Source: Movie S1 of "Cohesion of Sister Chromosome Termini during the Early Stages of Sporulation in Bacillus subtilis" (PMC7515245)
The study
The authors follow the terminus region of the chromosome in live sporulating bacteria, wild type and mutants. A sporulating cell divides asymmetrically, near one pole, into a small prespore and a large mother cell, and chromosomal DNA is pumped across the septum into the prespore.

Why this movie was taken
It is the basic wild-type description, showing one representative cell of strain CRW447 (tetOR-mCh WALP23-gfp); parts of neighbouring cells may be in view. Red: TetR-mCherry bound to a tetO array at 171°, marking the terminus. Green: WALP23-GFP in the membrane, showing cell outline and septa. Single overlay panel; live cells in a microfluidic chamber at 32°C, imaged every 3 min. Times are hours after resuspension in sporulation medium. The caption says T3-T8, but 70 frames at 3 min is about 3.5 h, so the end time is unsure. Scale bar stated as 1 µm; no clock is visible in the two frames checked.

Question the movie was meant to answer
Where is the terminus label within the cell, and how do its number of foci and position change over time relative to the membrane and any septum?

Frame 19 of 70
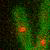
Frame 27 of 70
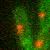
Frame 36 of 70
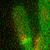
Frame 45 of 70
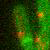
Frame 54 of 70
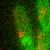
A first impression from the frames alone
All resolvable terminus label moves to the septum, with no sister focus left at mid-cell. Seen: after the septal band forms, the mid-cell TetR-mCherry label stretches (frame 34) and reaches the septum (frame 36). No focus remains at mid-cell then or later. Known: SpoIIIE should pull in only the prespore chromosome, so the mother cell's terminus has no obvious need to move. Inference: if two termini are present, they may be physically linked (paired, catenated, an unresolved dimer or incompletely replicated) so that pumping one drags the other. Alternatives are a separate pathway that brings the mother-cell terminus to the septum, or a mother-cell copy too dim to see during the move.

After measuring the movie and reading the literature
Both chromosome ends travel together to spore septum
In this cell, as in the four other cells with a working DNA pump that were checked, the labelled chromosome ends move together to the new spore wall and none stays behind, although only one belongs in the spore; this is the main result of the source paper.

A sporulating Bacillus cell pumps one of its two chromosomes into the small prespore. Only that chromosome's terminus has to reach the septum, so the first reader was right to be struck that no label stayed behind. What holds the two termini together is not tested in any movie here.

The observation holds. The septal band appears at about frames 25-27. The terminus label, often two touching spots (frames 29, 34, 35), moves from s 17.5 px in frame 32 to 29.6 px in frame 36. In frames 36-39 the mid-cell maximum is 34-41 counts, whereas a half-brightness test focus gives 66-71. A copy at about a third of normal brightness or less could be missed.

The same is true in 5 of 5 SpoIIIE+ cells, one per movie (this one, S2, S4, S5, S6): no frame after arrival exceeds the half-focus level. In 1 of 1 spoIIIE36 cell the same measure finds the label still at mid-cell. In S6, after both labels reach the first septum, one crosses to the second septum and vanishes, so a second terminus had been carried along.

The best explanation is that the sister termini are linked and SpoIIIE carries both, about 80% likely. Independent movement of the mother-cell terminus remains possible.

None of this is new. It is the title and Fig 1 of the source paper, which shows this very cell and nine more, no movement in 10 of 10 spoIIIE36 cells and the spoIIGA crossing in 10 of 10, evidence that replication ends earlier, and nearly the same list of links that the first reader proposed. The nearest other paper opened reports pairing of sister termini in E. coli.

One detail was missed by the first reader. In frames 37-39 there is no focus anywhere: the peak drops from 108 to 34-46 and returns to 138 in frame 40. Red at the far end of the cell rises from 18.6 to 31.8 and falls back to 21.6, while total red is steady and neighbours stay bright. This fits TetR leaving both arrays and re-binding to one, about 55% likely. Against it: 1 cell; 0 of 3 comparable movies show it; similar far-end red occurs in frames 54 and 62 with a focus present, and the returned focus is nearly as bright as the pair. Fig 1B shows the break without comment in the text read. Raw z-stacks of more cells at shorter intervals would settle it.

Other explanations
1. Independent SpoIIIE-dependent transport of the mother-cell terminus, or relaxation of the mother-cell nucleoid toward the septum, with no physical link (about 12%): not separately tested.
2. A dim mother-cell copy stayed at mid-cell (about 5%): excluded at half brightness in 5 of 5 cells, not at about a third or less; the overlay is 8-bit and compressed.
3. Only one terminus copy existed (about 3%): two spots resolve before and during the move; spoIIGA cells show a second copy; qPCR and DnaN put termination earlier.
For the gap only: (a) this cell briefly out of focus, about 25%: for it, it is 1 cell, and single-plane peaks dip elsewhere (S2 frame 60 drops to 63 as the field blurs); against it, red rises far from the septum at constant total, and neighbours stay sharp; (b) focus hidden in the septum or prespore, about 10%: prespore red is 24-27 in frames 37-39 against 49-50 in frames 35-36; (c) exposure, lamp or repeated-frame fault, under 5%; remainder unknown.

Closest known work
PMC7515245 (source, opened): same cell, observation, explanation and candidate links. All that is left over is the uncommented label-free interval, frames 37-39, in one cell.
PMC7394560 (opened, keyword passages): E. coli sister ter regions stay paired through MatP, ZapB and catenanes until FtsK acts. Same: paired sister termini, resolved near a DNA translocase; differs: symmetric division, no pumping of one sister across a wall.
Bogush 2007 (not found in PMC; not opened): per the source, a single terminus focus was reported, with SpoIIIE-dependent separation.
PMC4423119, PMC3646729 (titles and openings only): SpoIIIE pump architecture.

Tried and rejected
Dim mid-cell focus: tested with added foci in six movies. Repeated or spliced frames: frame differences uniform at about 10-13. Whole-field fading: neighbours bright. Gap in S2, S4, S5: not found. S6 loses its peak and stays diffuse from about frame 51, after the last terminus reaches septum 2, as the paper expects, but it is crowded and its peaks are unreliable (one early value is 12), so it is only a loose comparison. In S2, S4 and S5 far-end red does not clearly rise on arrival, so the release signature is not general. Copy counting from flux: after/before about 0.7, too noisy to count copies.

